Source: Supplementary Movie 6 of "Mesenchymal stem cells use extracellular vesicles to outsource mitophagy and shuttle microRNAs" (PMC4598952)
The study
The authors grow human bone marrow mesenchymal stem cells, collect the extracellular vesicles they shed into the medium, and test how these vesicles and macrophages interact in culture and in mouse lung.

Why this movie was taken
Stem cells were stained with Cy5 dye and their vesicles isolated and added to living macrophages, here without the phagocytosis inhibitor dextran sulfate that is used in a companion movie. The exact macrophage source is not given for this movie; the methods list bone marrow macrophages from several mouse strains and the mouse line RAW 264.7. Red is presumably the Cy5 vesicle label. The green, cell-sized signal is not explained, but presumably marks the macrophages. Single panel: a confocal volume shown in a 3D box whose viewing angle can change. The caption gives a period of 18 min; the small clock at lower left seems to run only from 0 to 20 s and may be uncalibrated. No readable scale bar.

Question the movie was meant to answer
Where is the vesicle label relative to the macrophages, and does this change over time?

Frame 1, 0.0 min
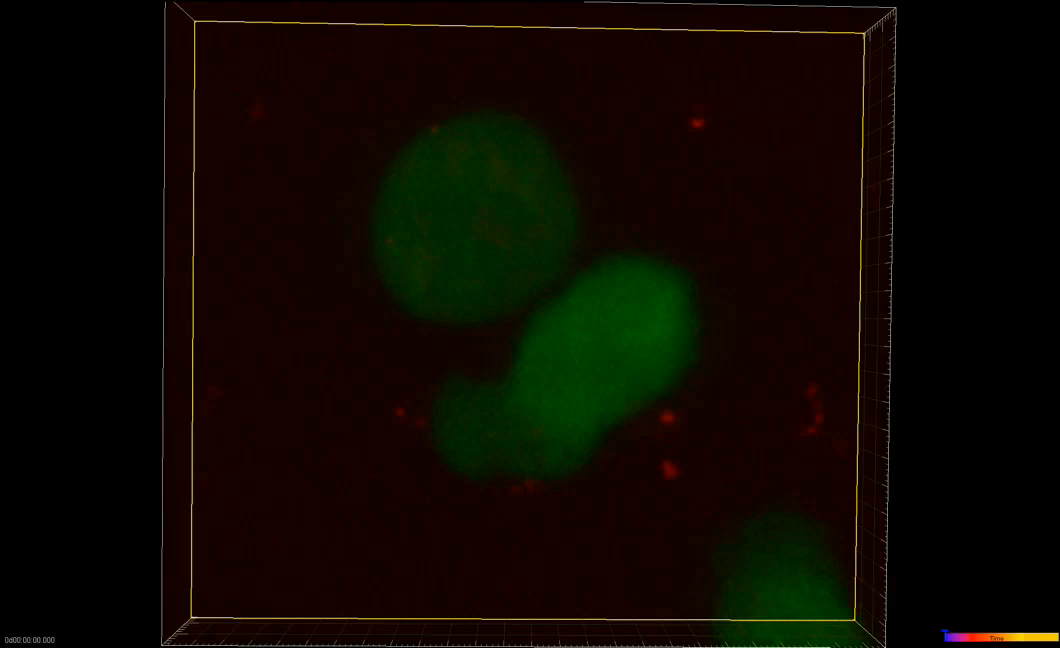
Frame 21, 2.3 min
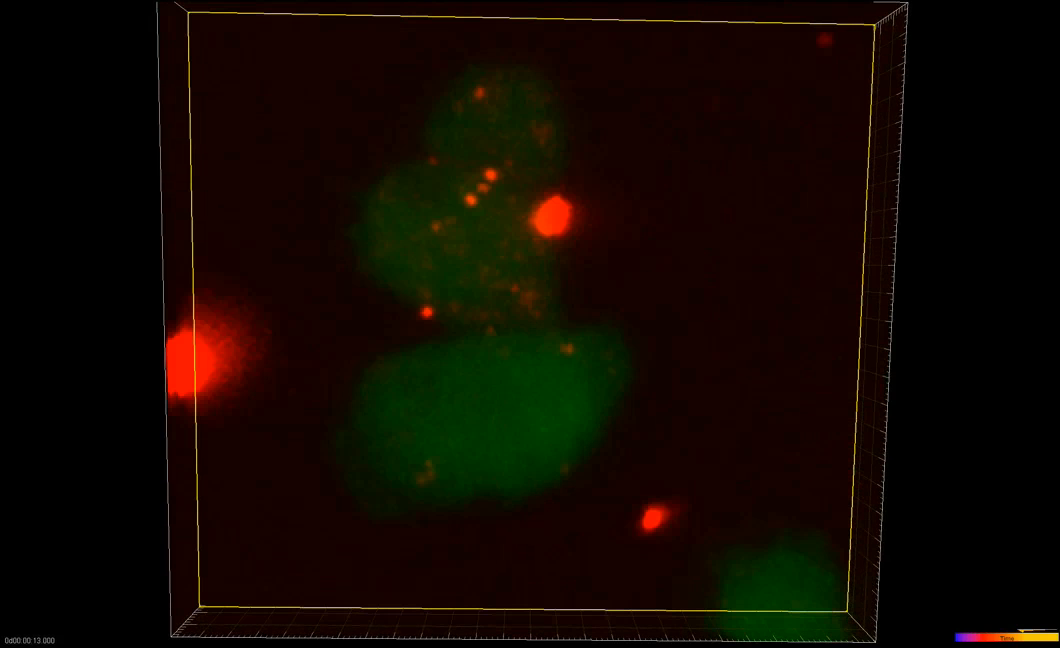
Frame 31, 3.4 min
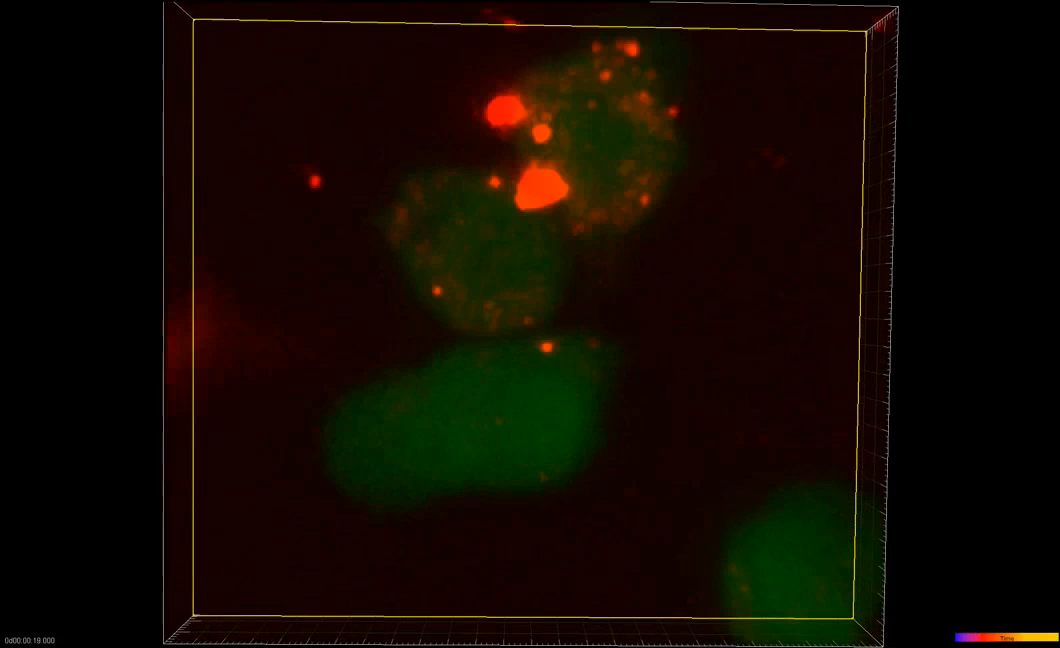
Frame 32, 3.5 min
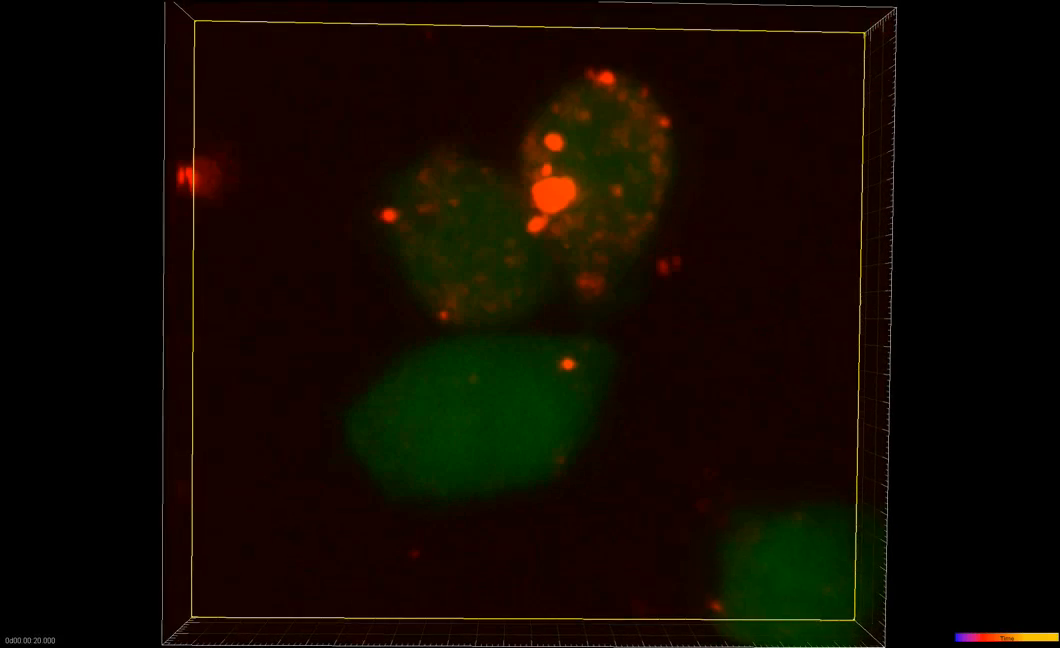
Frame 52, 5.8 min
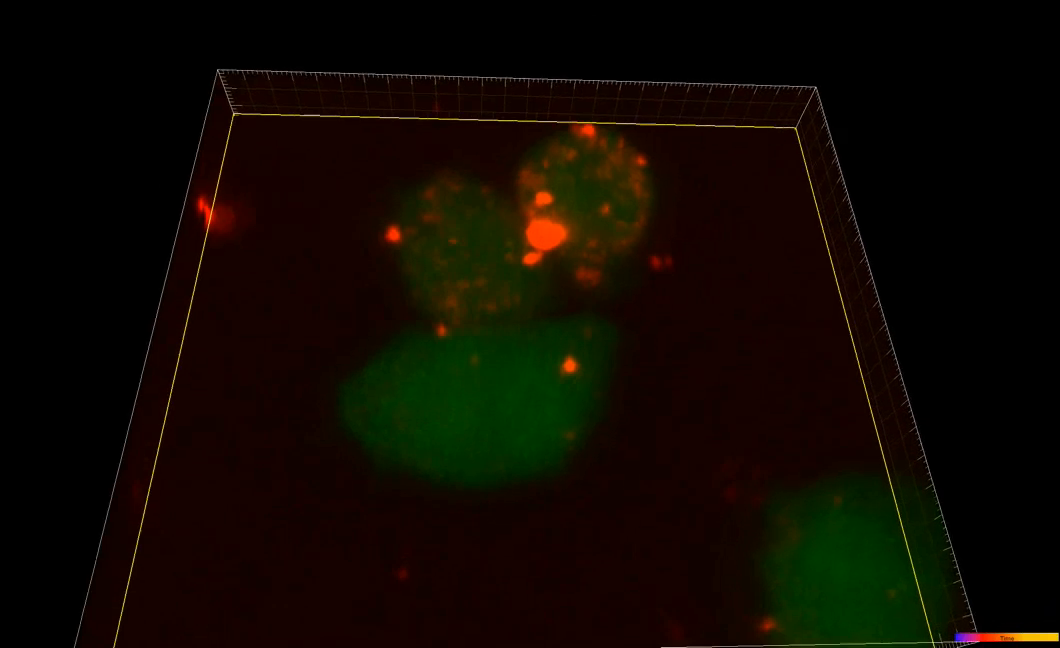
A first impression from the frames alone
A division-like split comes just before a burst of vesicle capture. The upper cell starts large, smooth, round and nearly free of distinct Cy5 puncta. By 0.5 min two smaller lobes occupy its place, each about 0.6 of the original outline. Puncta over this pair then rise from about 4 to nearly 50 by 2.3 min, and higher by 3.1 min, while the undivided lower neighbour stays sparse. Many cells reduce surface uptake in mitosis and recover it around cytokinesis. If this cell was dividing, the burst may mark daughters regaining endocytosis and membrane area, which would make cell-cycle stage a hidden source of variation in vesicle uptake. This is a guess from one cell: there is no chromosome marker, and a second cell hidden beneath the first or entering the volume could look the same.

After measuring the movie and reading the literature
One macrophage becomes two; vesicles gather later
In one movie a round macrophage is replaced by two smaller cells, perhaps by dividing, but the main build-up of stem-cell vesicles comes well afterwards, when a large clump settles beside the pair, so a cell-cycle cause is not supported.

The decisive tests are missing: there is no chromosome marker, no raw stack, no calibrated interval and no second dividing cell exposed to vesicles. Everything below rests on one event in one movie.

What is seen. The time-lapse is 21 stored volumes (v0-v20); the rest of the file rotates and sections the last one. In v0-v2 the upper macrophage is one smooth disc. In v3 two lobes replace it, with 0.63 and 0.55 of its area. Cy5 puncta over the pair rise from 4 in v0 to 45 in v13 and 89 in v17, while the one undivided neighbour never exceeds 12. The reader's numbers hold.

Did it divide? Perhaps, about 0.5. Two lobes near 0.63 of the mother's area are what an equal split of a sphere predicts, and green brightness is unchanged. The main rival is real in this paper: in Movie 3 two macrophages stack into one near-round object and come apart. That stacked outline was 0.62 of the separated pair; here it is 0.845, and division predicts 0.79. But the pair later grows to 1.47 times the mother's outline and 1.53 times its summed green, the division-like case in Movie 5 gave unusable outlines, and if the sequence spans 18 min the split took about 54 s, fast for cytokinesis.

Did division cause the capture? Not supported. Counts stay at 6-11 for the five volumes v3-v7. The sustained jump comes at v13, when a large Cy5 clump settles beside the pair and saturated pixels go from 42 to 1,171. The lobes then differ, 45 against 27 puncta, which a shared mitotic exit does not predict. Ongoing uptake with local delivery is simpler, although it is inferred, and puncta already rise from v8, before the clump. The neighbour is a weak control: its brighter green suppresses displayed red.

What is known. Fig. 7a appears to show this field, with two loaded cells and one nearly empty; its undated 'Untreated' panel already shows the upper pair apart, which would count against division if it came first. The passages read do not discuss division. Return of clathrin uptake in late anaphase is established, while another paper takes endocytosis as constant through mitosis. Seven searches showed nothing aligning macrophage vesicle capture to division.

Verdict. A possible division and a real, uneven vesicle gain share a field. Their order is seen; a causal link is untested. Aligning uptake to anaphase in many cells, with an inert tracer, would test it.

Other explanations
Split:
1. Two existing cells stacked and sliding apart, about 0.4 (other causes 0.1). For: Movie 3 shows this, one near-round outline in frame 5, two cells in frames 3 and 8 (1 pair); re-overlap in v4; later cell sizes; Fig. 7a 'Untreated' shows a similar pair already separate. Against: 0.845 v 0.62; solidity 0.99; no second contour seen inside v0-v2.
Gain (these may add to each other):
2. Mitotic exit raises capture, 0.06. For: order of events in 1 of 1 candidate, sparse undivided neighbour, published return of clathrin uptake in late anaphase. Against: no step in v3-v7, clump arrival, unequal lobes, no marker or tracer.
3. Display artefact alone, about 0.1. For: red suppressed on bright green, axial clipping. Against: single sections show many puncta in the pair and few in the lower cell.
4. Lasting difference between cells unrelated to division, about 0.25 as a contributor. For: green brightness differs from v0. Against: no independent marker.

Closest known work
Nearest, opened: PMC3924242, which states that clathrin-mediated endocytosis stops after prophase and resumes in late anaphase. Same: the proposed principle. Differs: clathrin route, not macrophage capture of vesicles. What would be new is only the application to vesicle capture by macrophages, and this movie does not establish it.
Opened: PMC2198941: volume falls about 30% by metaphase and recovers before abscission, surface area recovers by membrane recycling, and endocytosis is said to remain constant. Same: rounding, two daughters. Differs: BSC1 cells, no vesicles; its premise speaks against an uptake rebound.
Abstract openings only: PMC8005704, macrophages internalize MSC membrane particles; PMC7733512, MARCO promotes exosome internalization. Neither opening mentions the cell cycle.
Seven searches showed no paper aligning macrophage vesicle capture to division; this is a limited search.

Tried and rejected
Stored volumes were counted from the clock and frame differences, because the listed minutes stretch over a display file. A chromosome shadow or second outline in the round cell was sought: only a faint darker patch, unusable. Area and puncta were each measured at three thresholds. Movie 3 served as a known stacking case, 1 pair. Movie 5 was meant as a division-like control, but its outlines failed: 4,479 px before (frame 297) and 1,569 + 2,278 px after (frame 309), a sum of 0.86, not the expected 1.26, with DIC highlights and an adjacent blurred body contaminating them. So the area test has no working positive control. Movie 7 was checked for division then uptake: none clear, and many cells fade or break up. A script failed and was rerun.

